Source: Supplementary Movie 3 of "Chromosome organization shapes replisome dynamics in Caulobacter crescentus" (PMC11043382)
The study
The authors film fluorescently tagged replisome proteins in live C. crescentus, a bacterium that replicates its single circular chromosome once per cell cycle, and test how chromosome organization relates to the positions of the two sister replisomes, one per chromosome arm.

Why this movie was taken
It shows the smc knockout (∆smc, CB15N background). SMC helps hold the two chromosome arms together near the origin, and ∆smc was previously reported to have reduced inter-arm alignment and slightly slower growth. DnaN, the replisome β-clamp, is fused to sfGFP and expressed from its native locus. A single panel overlays phase contrast (grey; cells dark) with DnaN-sfGFP, which appears in an inferno-type pseudo-colour (purple dim, yellow-white bright). Cells grow on an M2G minimal-medium agarose pad at 28 °C. One frame every 2 min, 100 frames, clock 00:00 to 03:18 h:min. Scale bar 10 µm.

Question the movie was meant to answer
How is the DnaN signal distributed in ∆smc cells, and how does its pattern change over time as they grow and divide?

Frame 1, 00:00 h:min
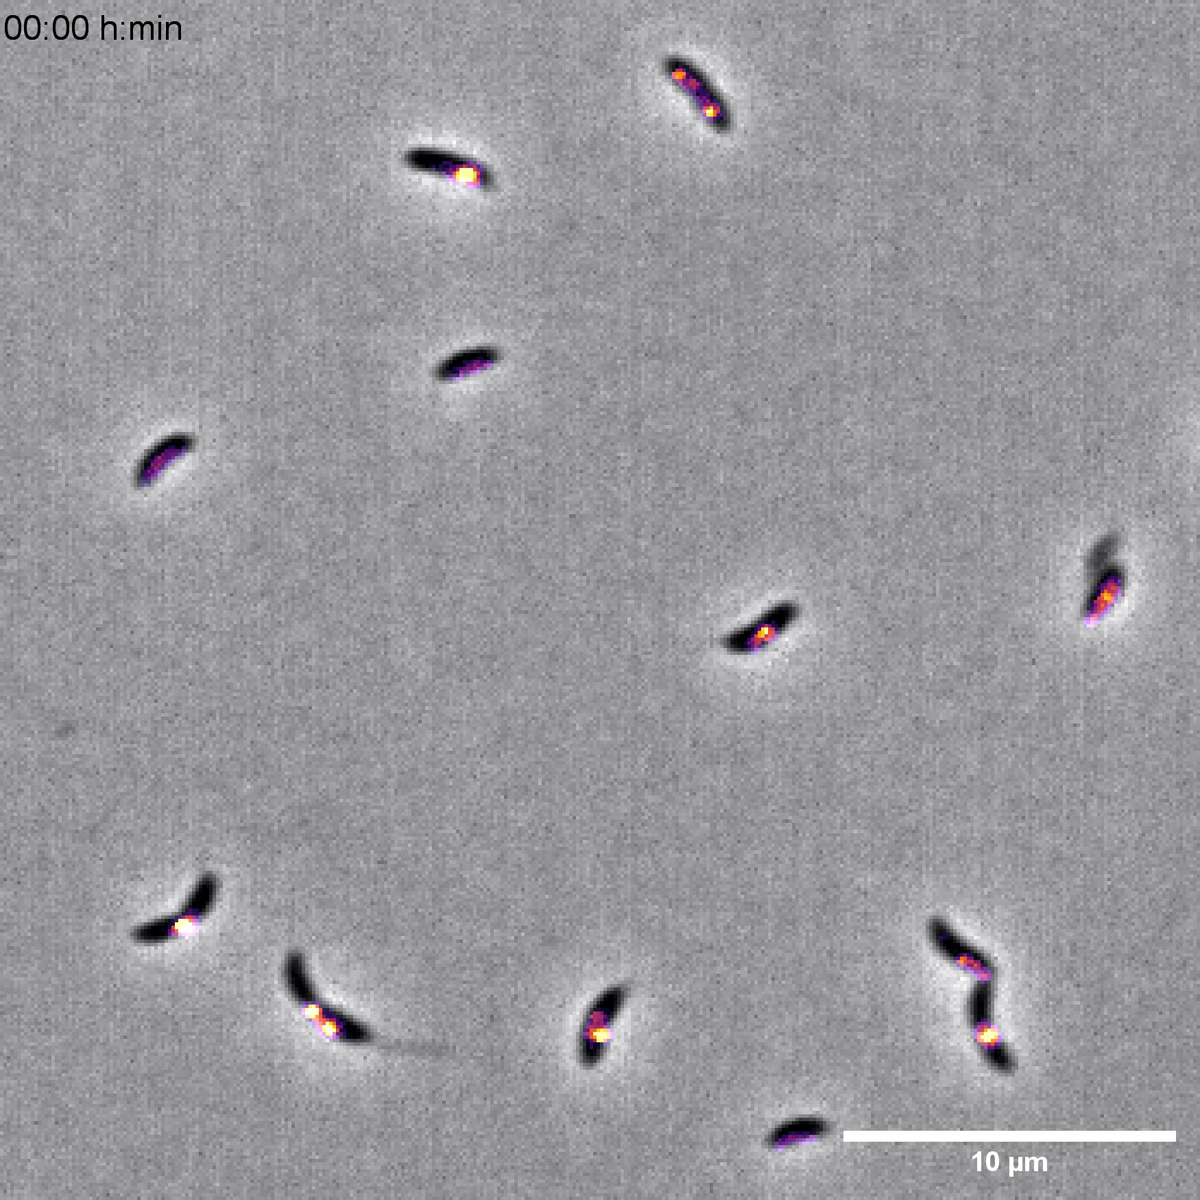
Each *Caulobacter* cell copies its one circular chromosome once per cycle. Two replisomes leave the origin in opposite directions, one along each arm. DnaN, the β-clamp that tethers polymerase to DNA, accumulates at active forks, so a DnaN-sfGFP focus reports replication and diffuse signal reports clamps not concentrated at forks. In wild type, replication normally starts near the stalked (old) pole and the replisomes shift toward midcell as DNA is copied and segregated. SMC, loaded near the origin, helps zip the arms together; its loss here tests whether arm alignment helps keep the sister replisomes close.

The population is asynchronous. Three short cells, about 2 µm long, hold only dim, spread DnaN, as expected of G1 swarmer-like cells that have not begun replicating. Several others are probably in S phase: some carry one compact focus, off-centre or near the middle, which could be two replisomes too close to resolve. The uppermost cell has foci about 1.5 µm apart toward opposite ends, consistent with separated sister replisomes, while a bent cell with a visible stalk has two only about 0.7 µm apart. One still frame cannot show whether such pairs persist or rejoin. DnaN's lean toward the same side in most cells is probably channel misalignment, not envelope binding.

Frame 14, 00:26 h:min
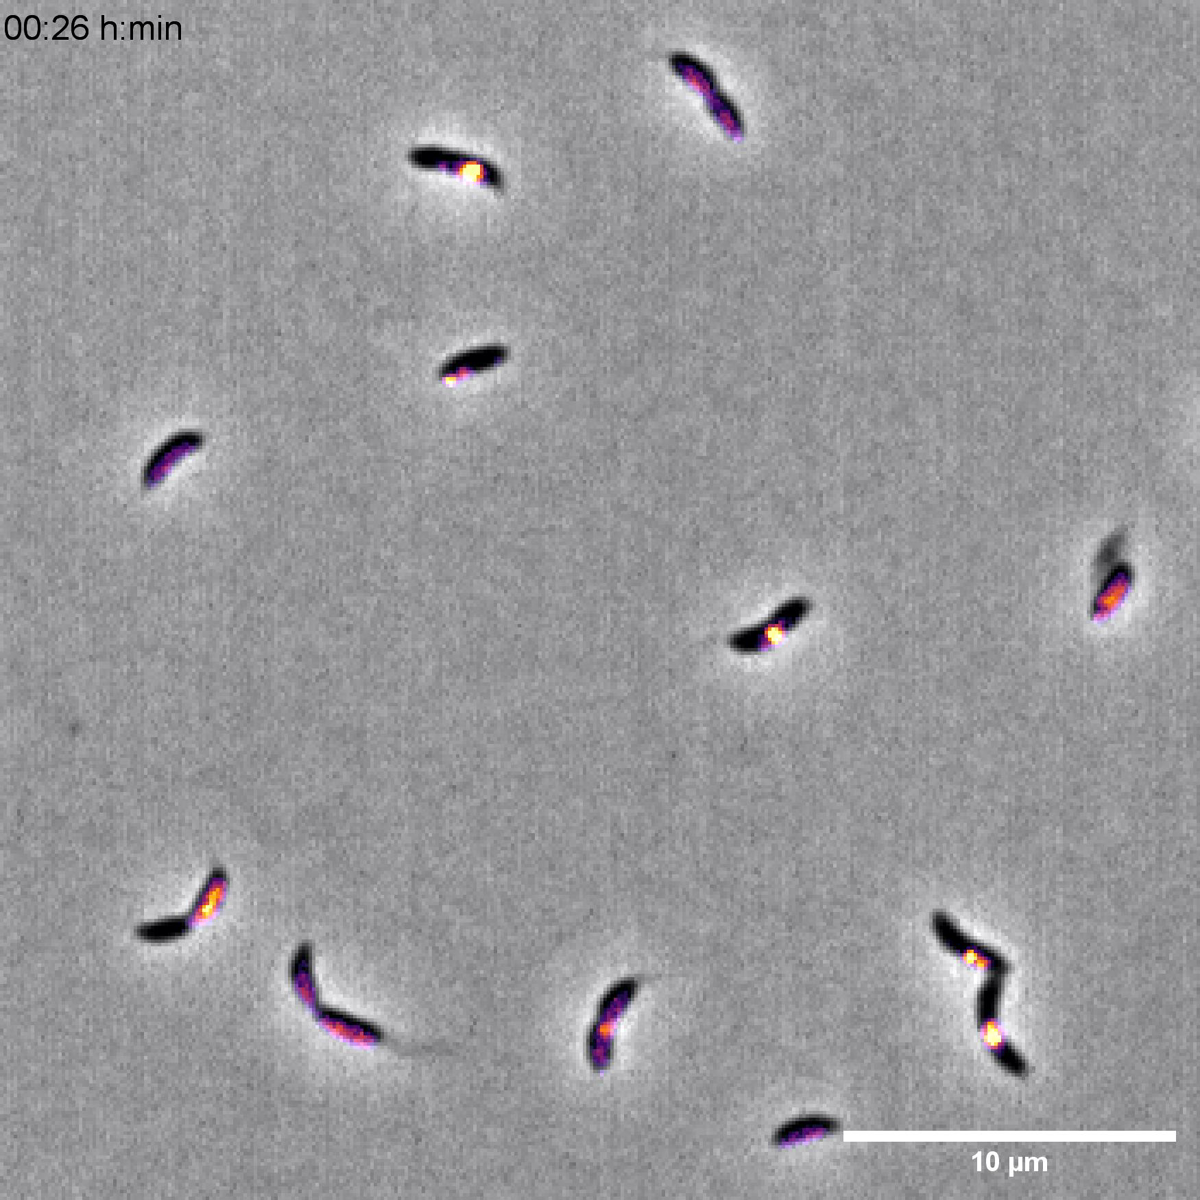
Several cells finish replicating and release their clamps, while another starts. In the uppermost cell, the separated DnaN foci come back together into one near midcell by 20–22 min, then disperse through both halves of the constricting cell by 24–26 min. The bent stalked cell's pair also merges, at about 14 min, before dispersing at 16 min. Separated replisomes can therefore rejoin without SMC, probably because both forks approach the shared terminus; loss of focus fits replisome disassembly there. A smaller bent cell begins releasing its clamps into both halves from about 22 min.

The V-shaped cell dissolves its focus between 14 and 18 min, but DnaN fills only one half. The halves were probably already sealed by division, or nearly so, leaving the sister almost no clamp. The stalked cell shares DnaN unevenly too, though both halves receive some.

Meanwhile, one of the dim short cells gathers DnaN near one pole from about 6 min, consistent with initiation at a polar origin; the other two stay diffuse, presumably still in G1.

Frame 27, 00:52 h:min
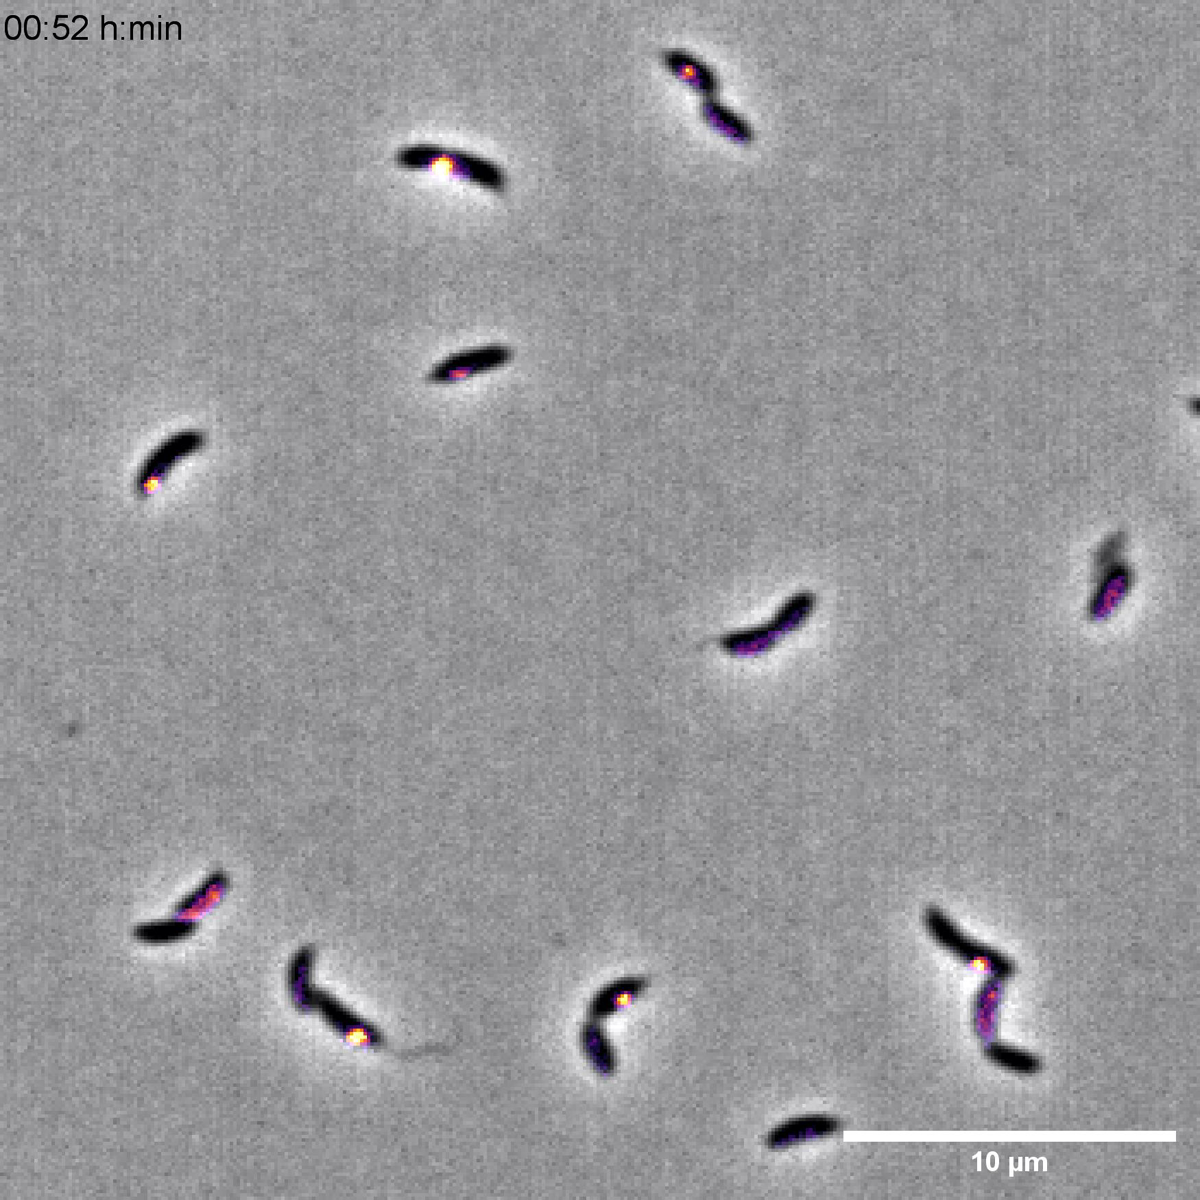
Division now gives sister halves different replication programmes. In the long-stalked cell, the stalked half regathers DnaN into a focus at its pole by 28 min, about 12 minutes after the clamps dispersed, while its sister stays diffuse. The smaller bent cell and the uppermost cell also each form a focus in just one half, by about 48 and 52 min; in the bent cell it is the stalk-bearing half. This fits the known asymmetry, with CtrA cleared from the stalked daughter but blocking initiation in the swarmer, so ∆smc appears to preserve it.

The lower cell of the adjoining pair terminates at 34–36 min, and one half keeps nearly all the DnaN, as in the V-shaped cell, again suggesting late termination relative to compartment closure. The central cell loses its focus between 38 and 40 min and fills both halves.

Another of the dim short cells begins replicating by about 30–32 min. The elongating cell's signal shifts about 0.8 µm through midcell, briefly doubling into foci about 0.65 µm apart at 48–50 min and becoming one again by 52 min, so its sister replisomes part and rejoin while replication continues.

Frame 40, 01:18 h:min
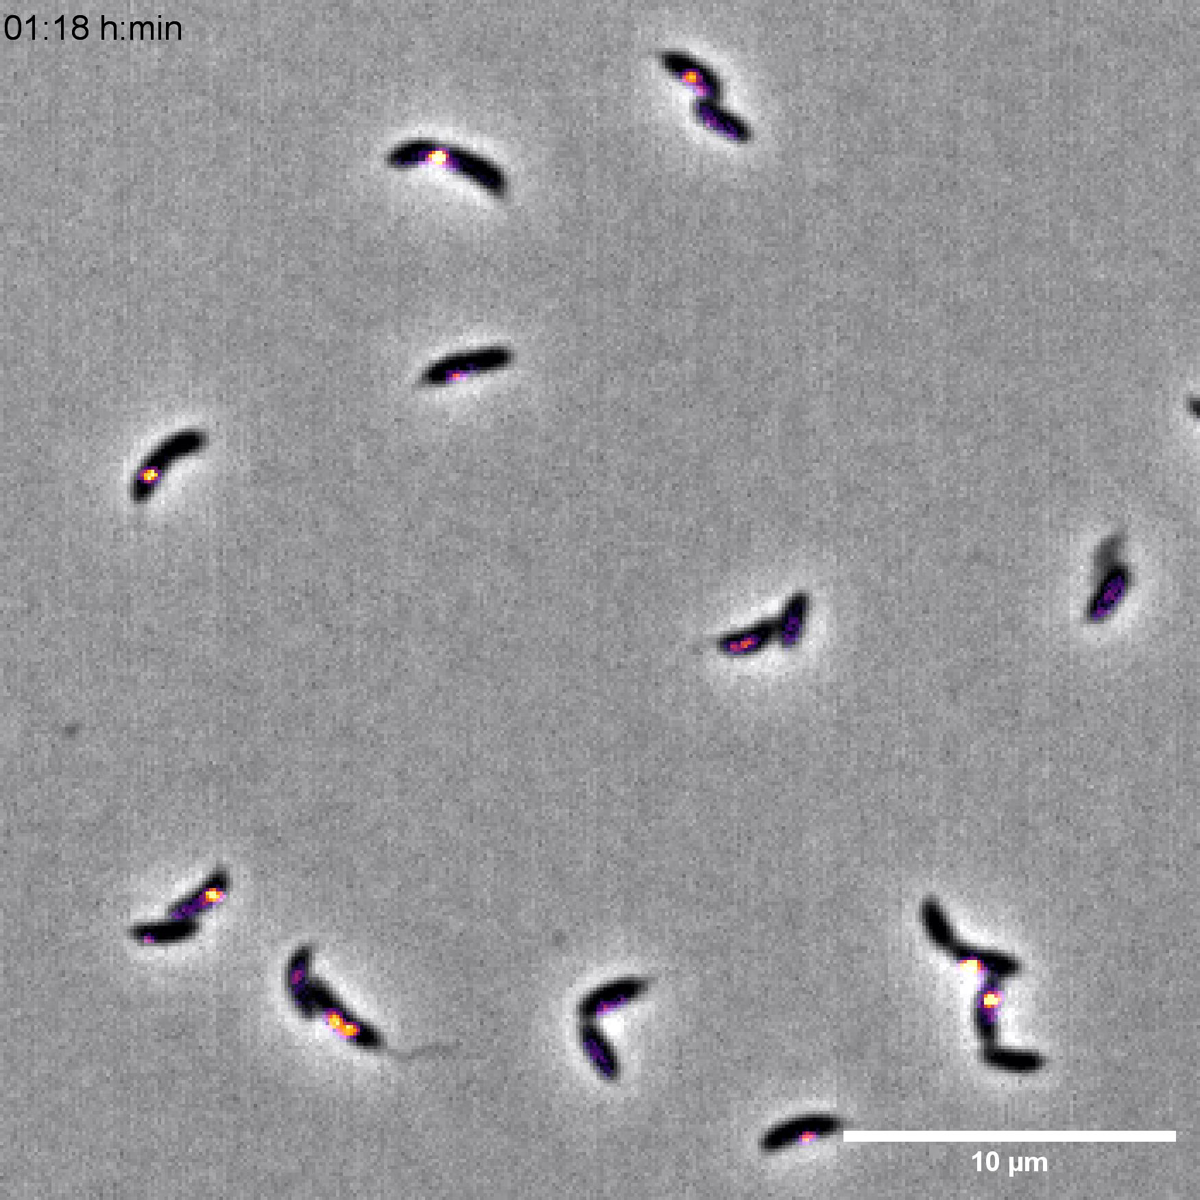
Most daughters that inherited clamps are now replicating. In the adjoining pair, the DnaN-rich daughter condenses its diffuse pool into a focus near one pole by 56 min, and the focus then moves inward. The V-shaped cell's richer daughter forms one by 64 min. Its clamp-poor sister stays dark until a faint spot appears at 78 min, perhaps a start with few clamps; the adjoining pair's clamp-poor half stays dark throughout.

The central cell's halves hinge apart, and DnaN begins to cluster in the stalked one by 76 min.

In the long-stalked cell, the stalked half's focus leaves the pole and resolves into two about 0.55 µm apart at 76–78 min, suggesting that sister replisomes separated during ongoing replication. Its sister half gains a focus at 58 min, about 30 minutes behind, which weakens from 74 min; this could be a focus leaving the focal plane.

A short, previously diffuse cell gains an off-centre focus, consistent with later G1 exit. The earliest initiator's focus moves inward from its pole. The elongating cell's focus splits by about 0.65 µm at 62 min and otherwise shifts back and forth around midcell as one spot.

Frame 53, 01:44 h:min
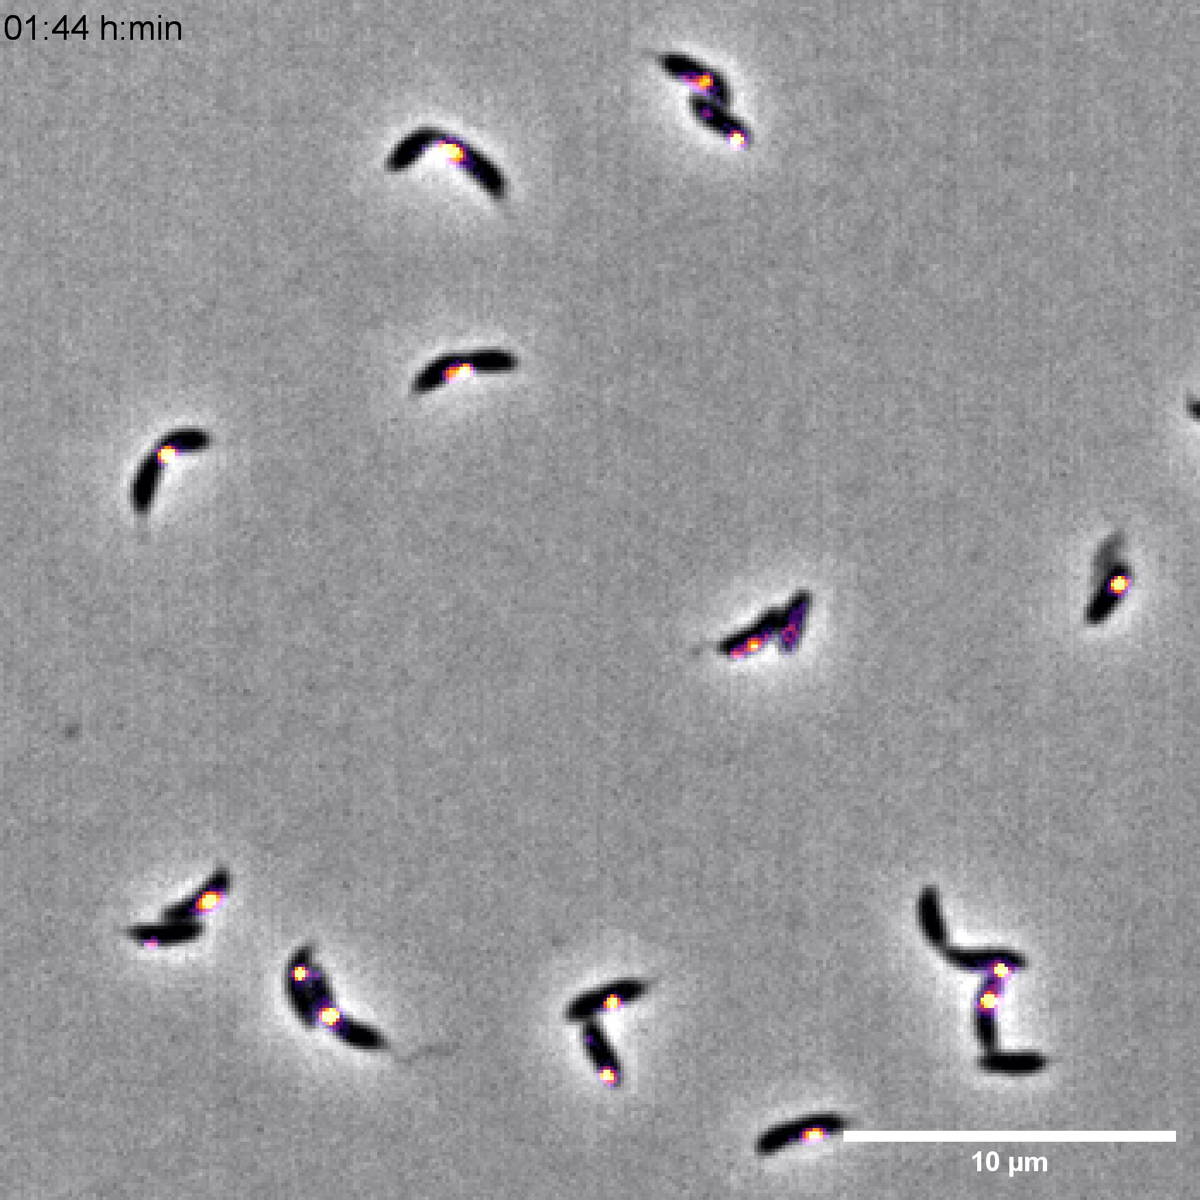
The late-starting daughters now enter S phase. The uppermost cell's previously diffuse half gathers DnaN at its outer pole by about 88 min, roughly 36 minutes after its sister. The bent cell's stalkless half does the same at 86–88 min, about 40 minutes after its stalked sister, as expected of a longer swarmer G1. The central cell's second half is still diffuse, nearly half an hour behind its stalked sister. The cell at the right, diffuse since the start, condenses its large clamp pool into one bright focus at 80 min.

Sister replisomes also part and rejoin. The elongating cell's focus splits by 80 min, its parts reach about 1.2 µm apart by 96 min, and they merge near midcell by 102–104 min. The bent cell's stalked half alternates between compact and stretched or double signals. Without SMC, the forks probably remain mobile while still sharing one chromosome.

In the adjoining pair, the upper cell's signal briefly doubles, merges, then disperses into only one half by 98–100 min. By 104 min a focus sits at that half's pole. Trapped clamps were probably recruited to a new origin within minutes, while the sister stays dark.

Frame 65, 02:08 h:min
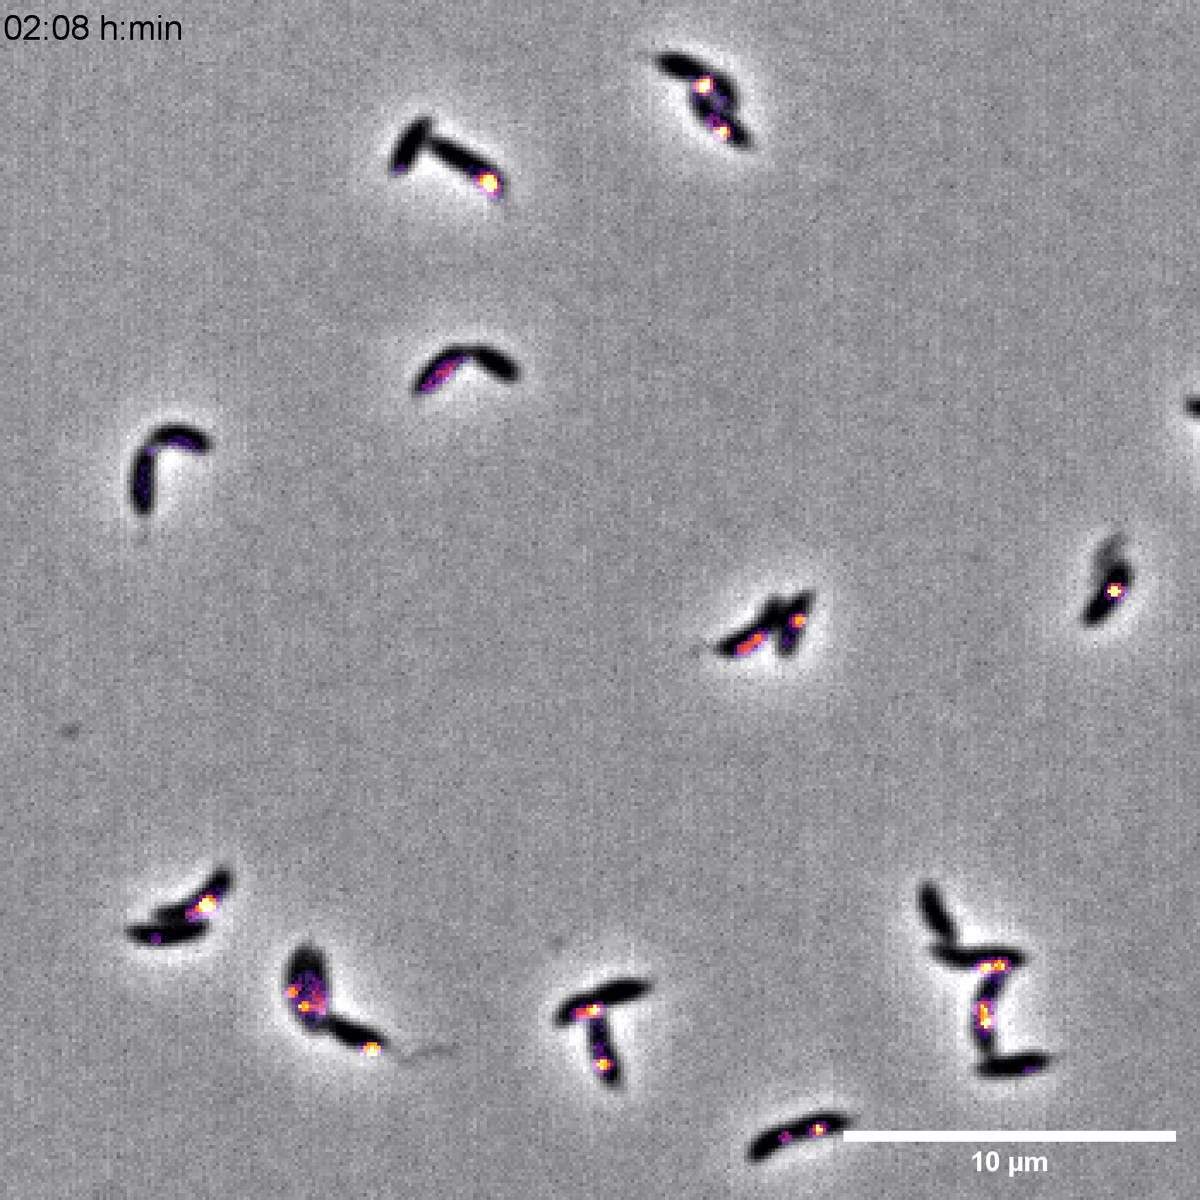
Termination dominates this interval, and what follows depends on whether the two halves still share cytoplasm. In the elongating cell, the undivided cell nearest the uppermost pair, the midcell DnaN focus disperses into one half at 110 min and gathers at that half's outer pole by 114–116 min. The recycled clamps were probably recruited to a new origin while the darker sister hinges away. In its neighbour, a doublet merges at midcell by 112 min, then disperses into one half at about 120 min without refocusing yet. The third fills both halves dimly, so its compartments were probably still open. Sister replisomes again meet before release without SMC.

The long-stalked cell loses its focus by 108 min, roughly 80 minutes after initiating, and regains one at the stalked pole by 124 min, a second round there.

The central cell's second half finally gathers DnaN at its outer pole at 108 min, about 32 minutes after its stalked sister. Clamp-poor halves start too: a faint, flickering spot appears in the adjoining pair's dark half from about 112 min and in the elongating cell's dark half at 128 min. Very few clamps may therefore suffice to begin replication. In the adjoining pair, both clamp-rich cells show doubled or stretched signals, consistent with mobile replisomes.

